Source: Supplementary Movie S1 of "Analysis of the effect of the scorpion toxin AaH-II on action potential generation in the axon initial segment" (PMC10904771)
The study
The authors use fast imaging in mouse neocortical brain slices to test how AaH-II, a scorpion peptide known to slow inactivation of voltage-gated sodium channels, acts on the axon initial segment (AIS) of layer-5 pyramidal neurons.

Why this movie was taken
It maps calcium signals during an action potential evoked by a brief current pulse at the soma. The neuron is filled through a patch pipette with the calcium indicator Oregon Green BAPTA-5N. Left: grey fluorescence images with a colour overlay of the normalised calcium transient (blue 0.25 to dark red 1); top is labelled +7 nM AaH-II (local delivery), bottom control. The legend gives the opposite order; the frame labels are used here. The arrow sits under the printed words "distal part of the axon initial segment"; the heading is the authors' wording. Right: somatic action potentials, control black, toxin red; a black tick below them changes position between first and last frames, apparently marking time. Imaging was at 10,000 frames per second; playback interval is not stated. Scale bars 40 µm, 20 mV, 6 ms.

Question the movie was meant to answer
How do calcium signals along the AIS during an action potential compare, in size and location, between control and toxin?

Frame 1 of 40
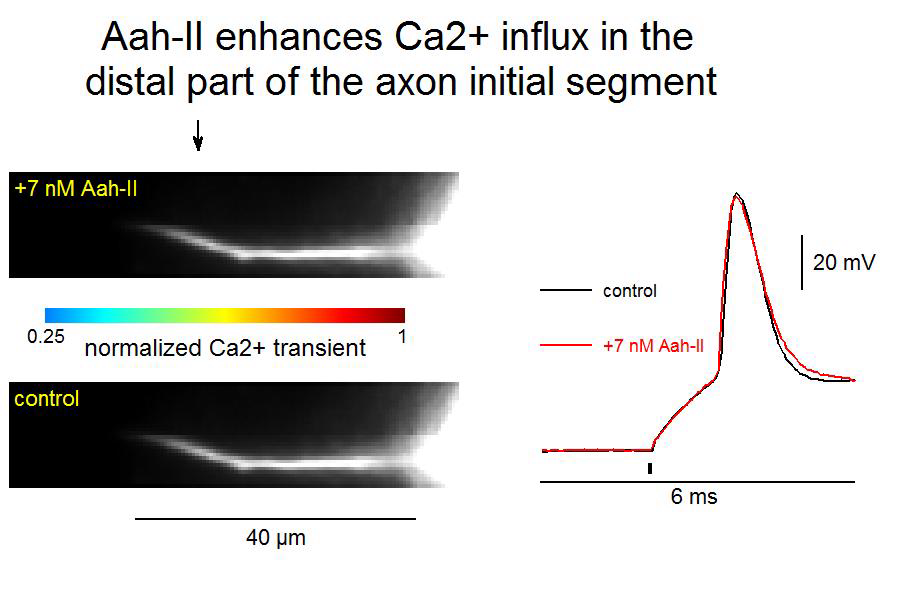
The neuron is at rest, about to be driven to fire. It is a layer-5 pyramidal cell whose axon leaves the bright, dye-filled soma as a thin process, visible for roughly 40 µm. This stretch includes the axon initial segment, where densely packed sodium channels normally start the action potential, which then propagates down the axon and back into the soma. In pyramidal neurons generally, Nav1.2 is concentrated proximally and Nav1.6 distally. The spike's depolarisation opens voltage-gated calcium channels, and other work suggests some calcium also enters through sodium channels. Oregon Green BAPTA-5N, a low-affinity indicator, follows this fast influx.

AaH-II slows sodium-channel inactivation, so the experiment asks whether the altered axonal spike admits more calcium, and where. The complete somatic traces already show a small effect: with toxin the upstroke comes slightly earlier, the peak is marginally lower and late repolarisation is slower, while the subthreshold charging is nearly identical.

The time marker sits at the onset of the current-evoked depolarisation, more than 1 ms before the upstroke. Neither axon carries any overlay, so no calcium transient has reached the 0.25 display threshold; the grey signal is dye fluorescence that outlines the cell.

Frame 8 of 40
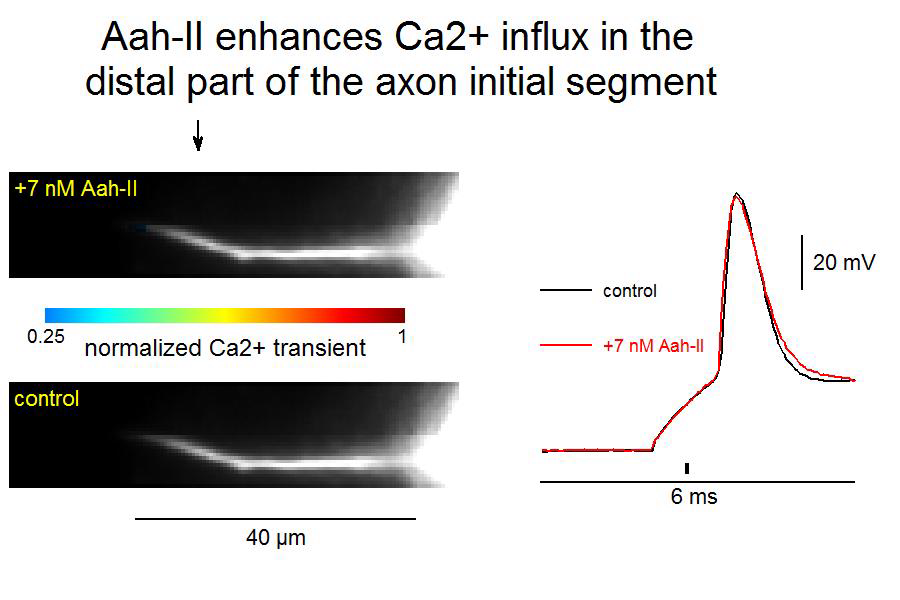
The neuron is still charging toward threshold. Injected current is filling the membrane capacitance, and the soma now sits roughly 15–20 mV above rest, about 0.6 ms before the upstroke. The marker has advanced about 0.7 ms over seven frames, which fits one frame per 0.1 ms. The two voltage traces overlap here, so the toxin has not measurably altered somatic charging; AaH-II acts on inactivation, which should matter mainly once many sodium channels have opened.

Almost the whole axon remains below the calcium display threshold in both conditions, as expected if most calcium channels need the spike's larger depolarisation. With toxin, a very faint patch just above threshold appears at the dim far tip of the visible axon, beyond the arrow. Early calcium entry through sodium or low-threshold calcium channels could produce it, but noise is at least as likely where so little dye fluorescence is collected, so persistence must decide.

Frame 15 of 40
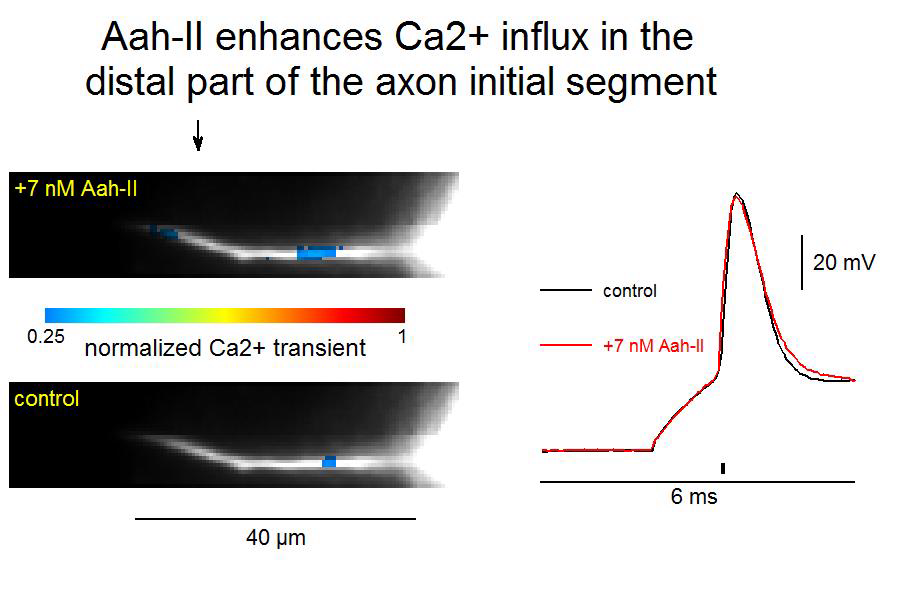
The neuron has crossed threshold and its soma is already on the upstroke, about 45 mV above rest in control and 60 mV with toxin, whose spike leads by roughly 0.06 ms. Calcium is beginning to enter the axon. With toxin, a stretch about 6 µm long, barely above 0.25, lies roughly 9–15 µm from the soma; control shows only a 2 µm spot near the same place. The toxin's lead alone could explain the larger stretch at a matched time.

Entry this early could include calcium passing through sodium channels, which in models of rat layer-5 axons precedes the slower calcium-channel current (PMC7380941). Calcium channels opened by an axonal spike already ahead of the soma could also explain it.

The toxin axon showed distal signal even before this. The faint patch noted earlier vanished, then returned about 0.2 ms before the somatic upstroke and has appeared in every frame since, some 3–8 µm beyond the arrow, while control shows none. That order would suit a spike that starts distally and invades the soma later, but dye is scarce there and the signal is still too dim to exclude noise.

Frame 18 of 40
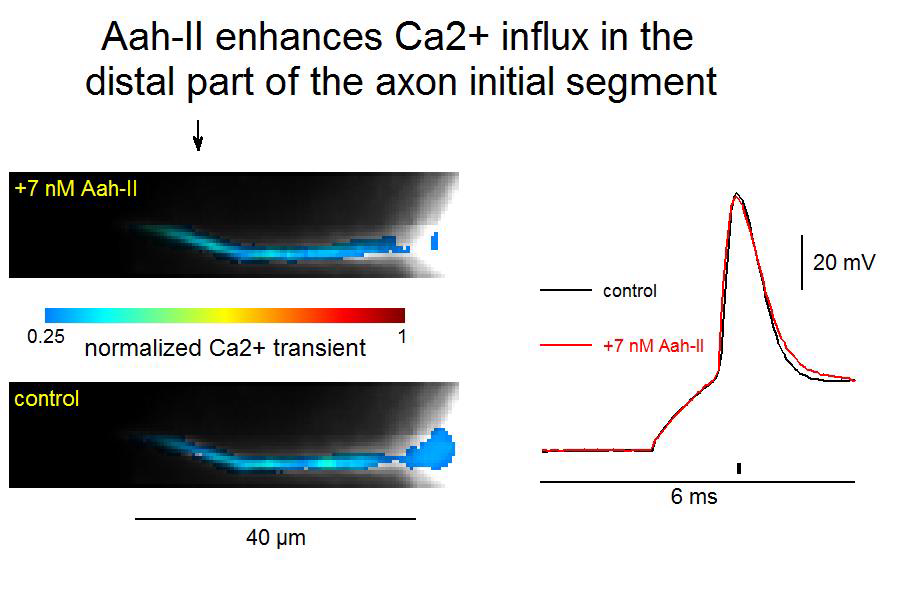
The axon now takes in calcium along almost its whole visible length, within about 0.3 ms, as the somatic spike reaches its peak. The axonal spike normally leads the soma, so the axon is probably already repolarising: calcium channels opened by depolarisation then meet a growing inward driving force. The signal appears in patches that join within two frames, which argues for local entry everywhere, since diffusion could not fill tens of micrometres so quickly.

The toxin axon filled first. One frame after the upstroke began to carry calcium, it already showed three separate stretches, while control's early spot had shrunk almost to nothing; a frame later both were largely filled. A lead of up to 0.1 ms fits the earlier toxin spike.

The distal toxin signal persisted and grew, so it was probably real calcium entry. It now reads about 0.40 beyond the arrow against 0.30 in control, and 0.35 against 0.29 at the arrow. Control has its strongest spot, near 0.4, about 10 µm from the soma. The toxin's lead could still explain the distal difference; prolonged sodium-channel opening could too.

Control shows a large patch at the axon's base where toxin has only a trace; a small difference around the threshold would be enough.

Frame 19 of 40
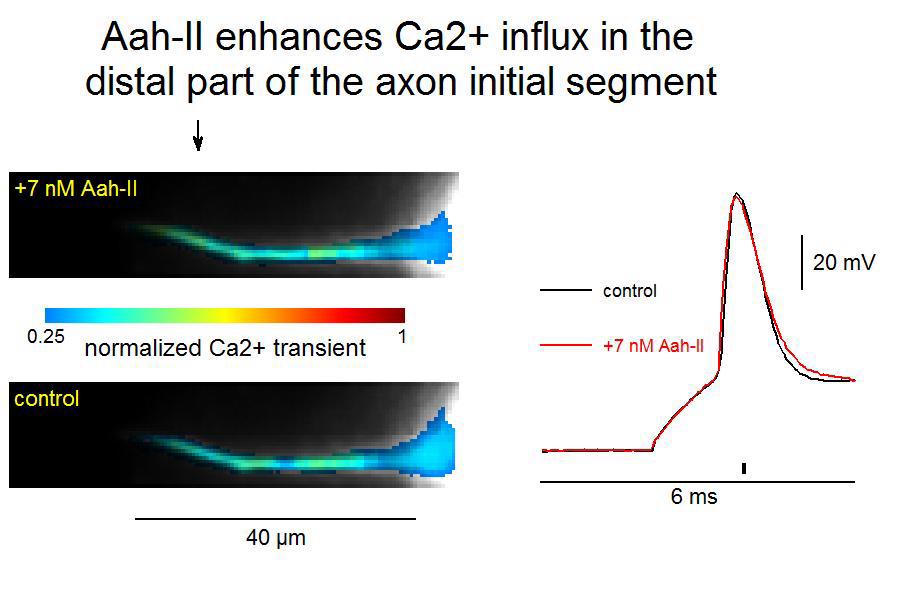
The neuron has just passed the peak of its somatic spike, and calcium is still accumulating along the axon, by roughly 0.1 in 0.1 ms. As the membrane begins to repolarise, calcium channels that are still open probably carry more current because the driving force on calcium grows.

The toxin axon's base has crossed the threshold and joined the axonal signal, so its near-absence a frame ago mostly reflected a value just below 0.25. The base remains slightly dimmer with toxin than in control, about 0.30 against 0.33, although the toxin spike leads, so timing does not explain this; normalisation or noise might. In both conditions the base lags the thin axon, as expected from its smaller membrane area per volume and the later somatic spike.

Both axons now have a strong spot about 12 µm from the soma, peaking near 0.48 in each, so that site is not specific to control. Near the arrow toxin leads modestly, about 0.44 against 0.39, and the gap is wider farther out, about 0.48 against 0.35. Control is rising too, so more influx cannot yet be separated from earlier influx.

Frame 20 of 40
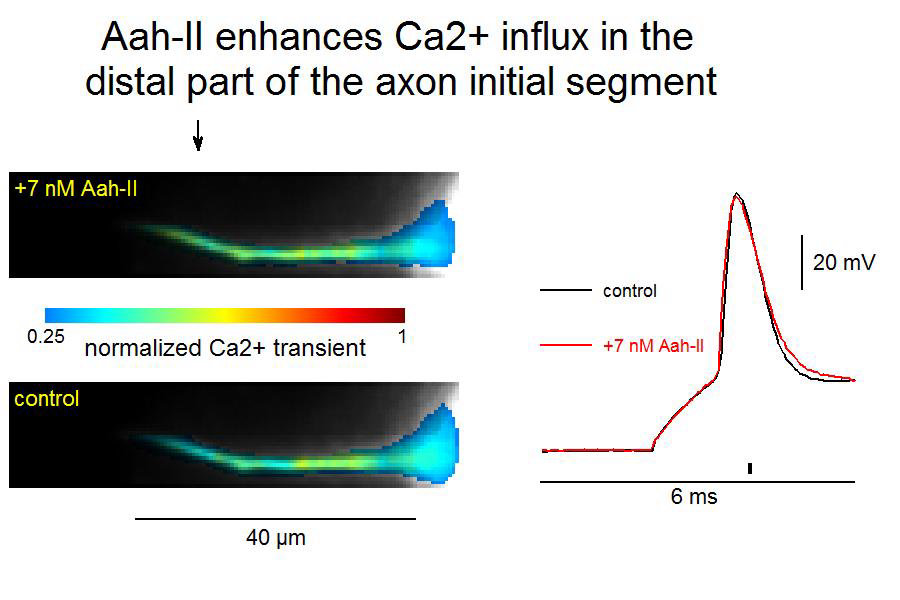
The neuron is now on the falling phase of its somatic spike, about 0.25 ms past the peak, and calcium is still entering the axon quickly. In just 0.1 ms, the middle and proximal axon rise to roughly 0.43–0.52 in both conditions, with local maxima near 0.57. This fits calcium channels that are closing but still passing current as repolarisation increases the driving force.

The difference between conditions is becoming regional. Within about 14 µm of the soma the two axons are nearly matched, and control is even slightly stronger about 12 µm out. Near the arrow, the toxin axon reaches about 0.47–0.5 while control stays at 0.39, and beyond the arrow the gap is about 0.12. A simple time lead should favour toxin all along the axon, so this pattern weakens that explanation and favours a local effect, perhaps a distal spike broadened by slowed Nav1.6 inactivation. The gap is still small, however.

The somatic traces have not yet separated in late repolarisation, so the distal difference precedes visible somatic broadening. The base remains dimmer with toxin.

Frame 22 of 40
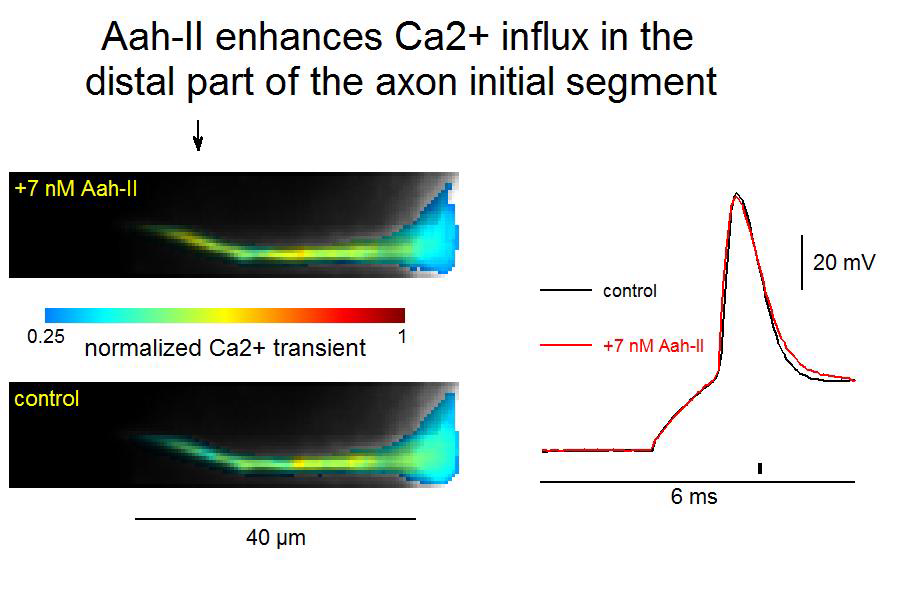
The neuron is nearly halfway through somatic repolarisation, between 0.4 and 0.5 ms past the peak, and the toxin-treated distal axon has pulled clearly ahead in calcium. Over two frames its signal near the arrow climbs from about 0.47 to 0.59, now matching its own middle stretch, while control rises only from 0.39 to 0.45 and stays dimmer than its middle axon. This within-axon contrast would survive a separate overall scaling of each condition, though not a location-by-location one.

Timing also now looks insufficient: control is still about 0.12 below the level toxin had reached a full frame earlier, yet the somatic upstrokes differ by less than 0.1 ms. Slowed sodium-channel inactivation probably keeps the distal membrane depolarised longer, holding calcium channels open or letting more calcium through sodium channels; calcium imaging cannot separate these routes.

The proximal axon is equal in both, and the middle axon only about 0.05 higher with toxin. The somatic traces have just crossed, leaving toxin some 2 mV more depolarised. The base fills further but remains dimmer with toxin, about 0.41 against 0.46, so the excess does not extend to the soma.

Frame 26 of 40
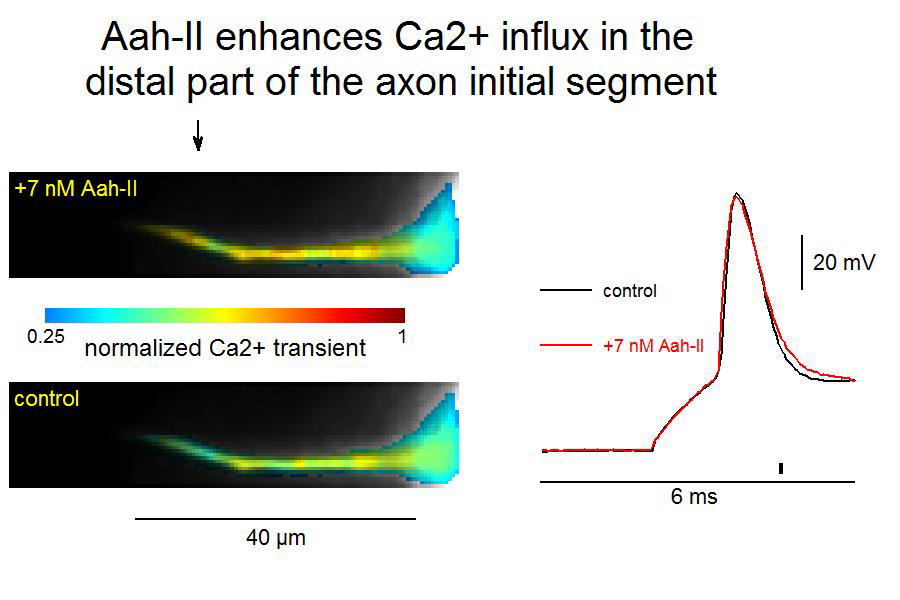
The neuron is in late somatic repolarisation, nearly 0.9 ms past the peak, and calcium entry into the axon is slowing. Over 0.4 ms the control axon near the arrow stays at about 0.45, while the toxin axon edges from 0.59 to about 0.62. That change is no larger than the fluctuation between frames, so most of the distal excess present now was already in place at frame 22. Because clearance is usually slow on this timescale, the low-affinity indicator approximates accumulated influx, and a flattening signal suggests that the fast entry has largely passed.

The middle axon becomes more even in both conditions, at about 0.62 with toxin and 0.55 in control, so the clearest difference remains distal.

The gap between the somatic traces has widened, with the toxin spike 3–4 mV more depolarised. The base nevertheless gains calcium at about the same pace in both and stays dimmer with toxin, near 0.47 against 0.52, so this late broadening adds no obvious calcium there, probably because most high-voltage-activated channels are already closing. Normalisation could still influence the comparison.

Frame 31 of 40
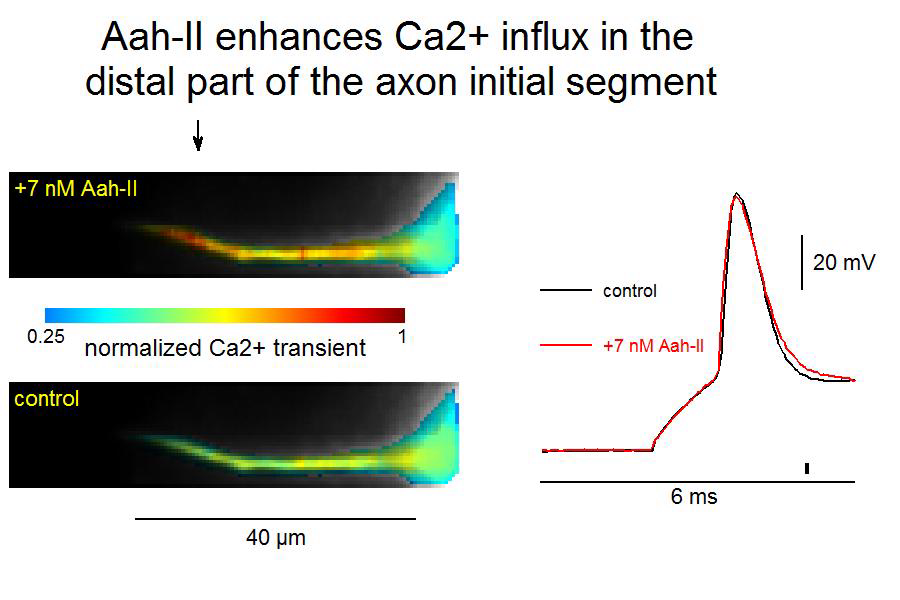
The toxin-treated axon is still accumulating calcium although the somatic spike is nearly over, about 1.35 ms past its peak. Near the arrow its signal climbs from about 0.61 to 0.72, with a local peak near 0.8, and stays raised over the last three frames. The gain is not confined there: the rest of the toxin axon rises by about 0.05–0.08, while control gains 0.03 or less anywhere along its axon. The late entry is therefore axon-wide and strongest distally, although low dye fluorescence makes exact distal values uncertain.

The toxin's strongest signal now lies near the arrow, exceeding its own middle axon at roughly 0.65–0.7. Slowly inactivating sodium channels could be carrying a lingering current that keeps the axon depolarised and some calcium channels open; in models of rat layer-5 axons, calcium channels dominate entry once the spike is over (PMC7380941). Calcium could also enter through the sodium channels themselves, and release from internal stores, which amplifies calcium signals in this segment in the same work, is untested here.

The soma is only 2–3 mV more depolarised with toxin, and the base gains equally in both conditions and stays slightly dimmer with toxin. The late gain is therefore probably governed by conditions in the axon rather than by the small somatic broadening.

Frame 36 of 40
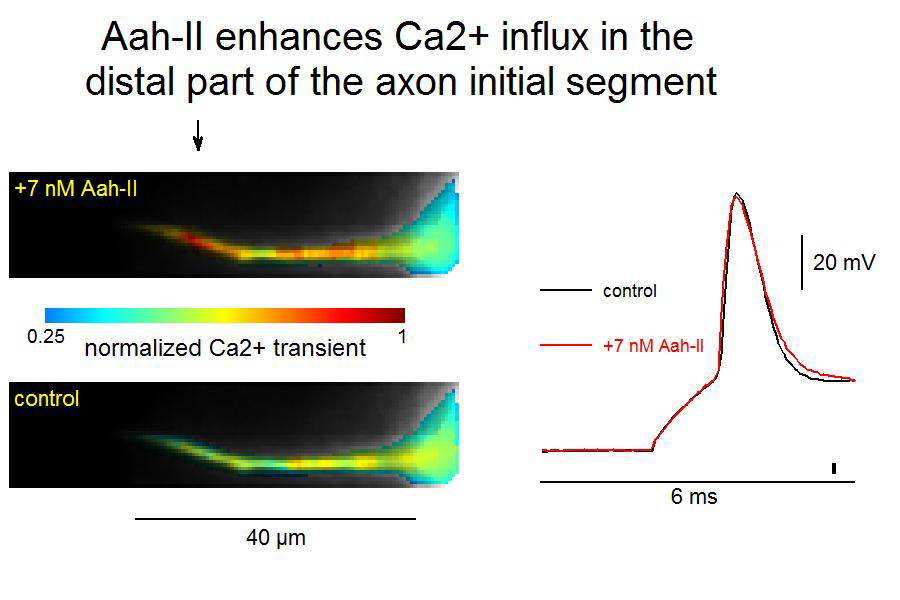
The toxin-treated distal axon now holds most of its calcium excess rather than clearly adding to it, about 1.85 ms after the somatic peak. Near the arrow its signal varies between about 0.7 and 0.8, with local peaks near 0.85, and averages 0.76; control varies between about 0.46 and 0.54. The gap between them, about 0.24, has barely changed since frame 31, so the late gain has persisted but is no longer widening.

The near-plateau suggests that net entry has become small, with clearance still too slow to matter. A residual influx balanced by pumps or diffusion would look the same. Both axons dim on the soma side of the bend in this frame alone; a dip shared in place and instant by two separately evoked spikes is noise rather than a local change in calcium.

The somatic traces have nearly reconverged, within 2 mV, about 25 mV above rest and close to the level from which the spike took off. The distal excess therefore outlasts most of the voltage difference, as a record of earlier influx should. The base remains dimmer with toxin, so the enhancement still appears confined to the axon, strongest distally.

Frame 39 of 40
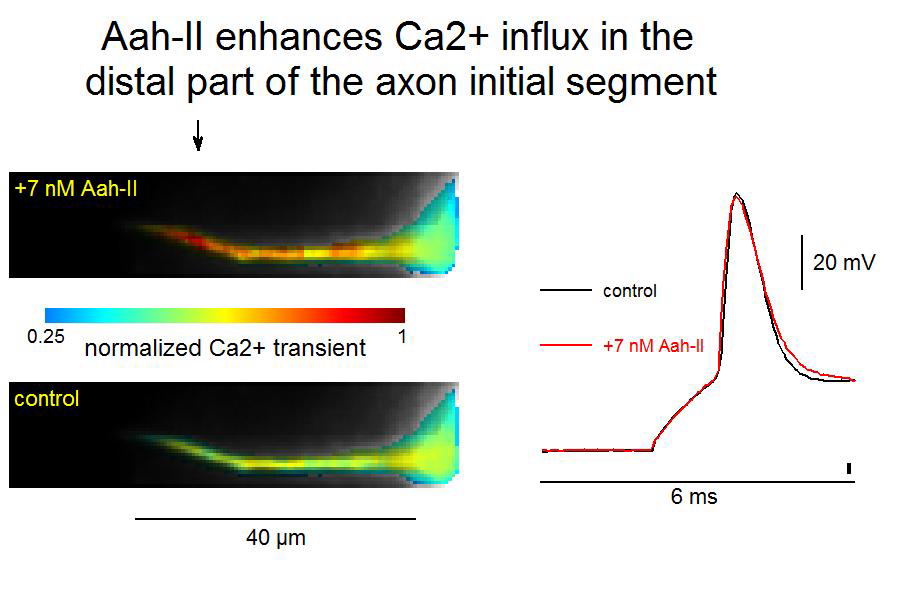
The toxin-treated axon keeps its distal calcium excess after the somatic voltages have come within about 1 mV of each other, about 2.15 ms past the peak and still on the depolarised plateau. Near the arrow its signal dips for two frames, then returns to about 0.82, with a local peak near 0.86, while control remains near 0.50–0.55. This fluctuation shows no clear further entry or clearance. The dimming at the bend has reversed, which supports noise.

Calcium should diffuse only a micrometre or so in this time, so the lasting distal maximum probably still marks where it entered. The toxin's middle axon is also higher, about 0.7 against 0.59 in control, so the enhancement is graded along the axon rather than strictly distal. The base remains dimmer with toxin, by the same 0.05 or so that it showed at frame 22.

The sequence fits slowed sodium-channel inactivation prolonging the distal axonal spike and increasing calcium influx, despite little somatic change. Without local voltage recordings or channel blockers, this cell cannot identify the entry route or the sodium-channel subtype, and normalisation limits absolute comparisons.

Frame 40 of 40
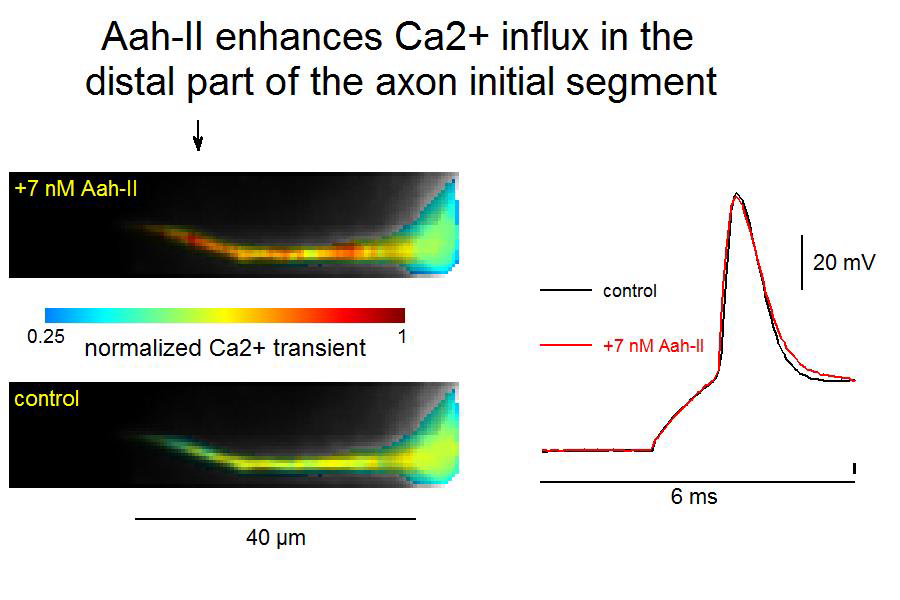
The neuron ends the recording still about 25 mV above rest, with its two somatic voltages merged and the calcium pattern essentially unchanged. Near the arrow, the toxin axon reads about 0.78 and control about 0.52. Both are slightly lower than a frame ago, but the drop is within earlier flicker, so it does not show clearance. A spot about 7–10 µm from the soma brightens with toxin, also within that range, and the base stays dimmer than in control.

Calcium removal, by pumps, exchangers and diffusion, normally takes far longer than the 2 ms or so since the spike peak, so the pattern probably still records where calcium entered. In this cell, AaH-II raises the normalised distal signal about 1.5-fold, raises the middle axon about 1.2-fold and barely alters the somatic spike. That fits sodium channels staying open longer in the distal AIS, though the movie ends before recovery and cannot show whether toxin also changes clearance.

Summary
The layer-5 pyramidal neuron converts a somatic current pulse into a spike, whose depolarisation lets calcium into the axon. At about 0.1 ms per frame, the soma charges for about 1.3 ms with the axon almost entirely below display threshold; only the toxin axon shows faint distal flecks, steady from about 0.2 ms before the somatic upstroke (frame 12). Calcium appears 9–15 µm from the soma during the upstroke (frame 15, 1.4 ms), and along nearly the whole visible axon at the somatic peak (frame 18, 1.7 ms). Such rapid filling requires local entry, because diffusion is too slow. By frame 22 (2.1 ms), the toxin-treated axon near the arrow reaches 0.59 while control is at 0.45. Control then creeps to about 0.52, whereas toxin climbs to about 0.72 around frame 30 (2.9 ms) and 0.77 at the end (3.9 ms), and the rest of its axon gains too. AaH-II probably keeps sodium channels open longer, especially distally, prolonging the local spike and hence calcium entry. The toxin's somatic spike is only a few millivolts more depolarised in late repolarisation, and that difference fades while the calcium excess remains.

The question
With AaH-II, the distal calcium signal is about 1.5 times control: about 0.78 against 0.52 at frame 40. The middle axon gains about 1.2-fold (0.70 against 0.58), and the base is slightly lower than control (0.54 against 0.59). The site of the maximum shifts too: control is rather even at 0.55–0.6 from the base through the middle axon and falls off distally, whereas toxin's maximum lies near the arrow. Frames 22, 31 and 40 show this best; frame 18 shows only a small distal lead. The movie answers clearly for relative pattern in this cell, but partly for absolute size, because normalisation is unspecified and distal dye is dim. It relies on the frame labels, which the legend contradicts, and does not establish mechanism.

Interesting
First, the earliest lasting signal is distal and only with toxin, before the somatic upstroke (frames 12–15); the site 9–15 µm out follows at frame 15, and control's small spot there almost vanishes a frame later. A distally started spike, with calcium entering through sodium channels or calcium channels, would give this order. Confidence is low, because the signal is barely above threshold where dye is scarce. Repeated trials with local voltage imaging and calcium-channel blockers would test it.

Second, the toxin-treated axon continues gaining calcium between frames 26 and 31, when the somatic spike is nearly over: about 0.11 near the arrow and 0.05–0.08 elsewhere, against 0.03 or less in control. Lingering sodium current may hold the axon depolarised; store release is possible. I am fairly sure of the gain, less of its cause. Axonal voltage and sodium imaging, calcium-channel blockers and store depletion would separate these.

Third, the base stays about 0.05 dimmer with toxin from frame 21 onward, while both conditions gain there at the same pace, despite the broader somatic spike. The slightly lower peak might open fewer calcium channels, but normalisation, recording order or uneven toxin delivery could explain it. Confidence in a biological cause is low; repeated absolute ΔF/F measurements with vehicle controls and washout would help.

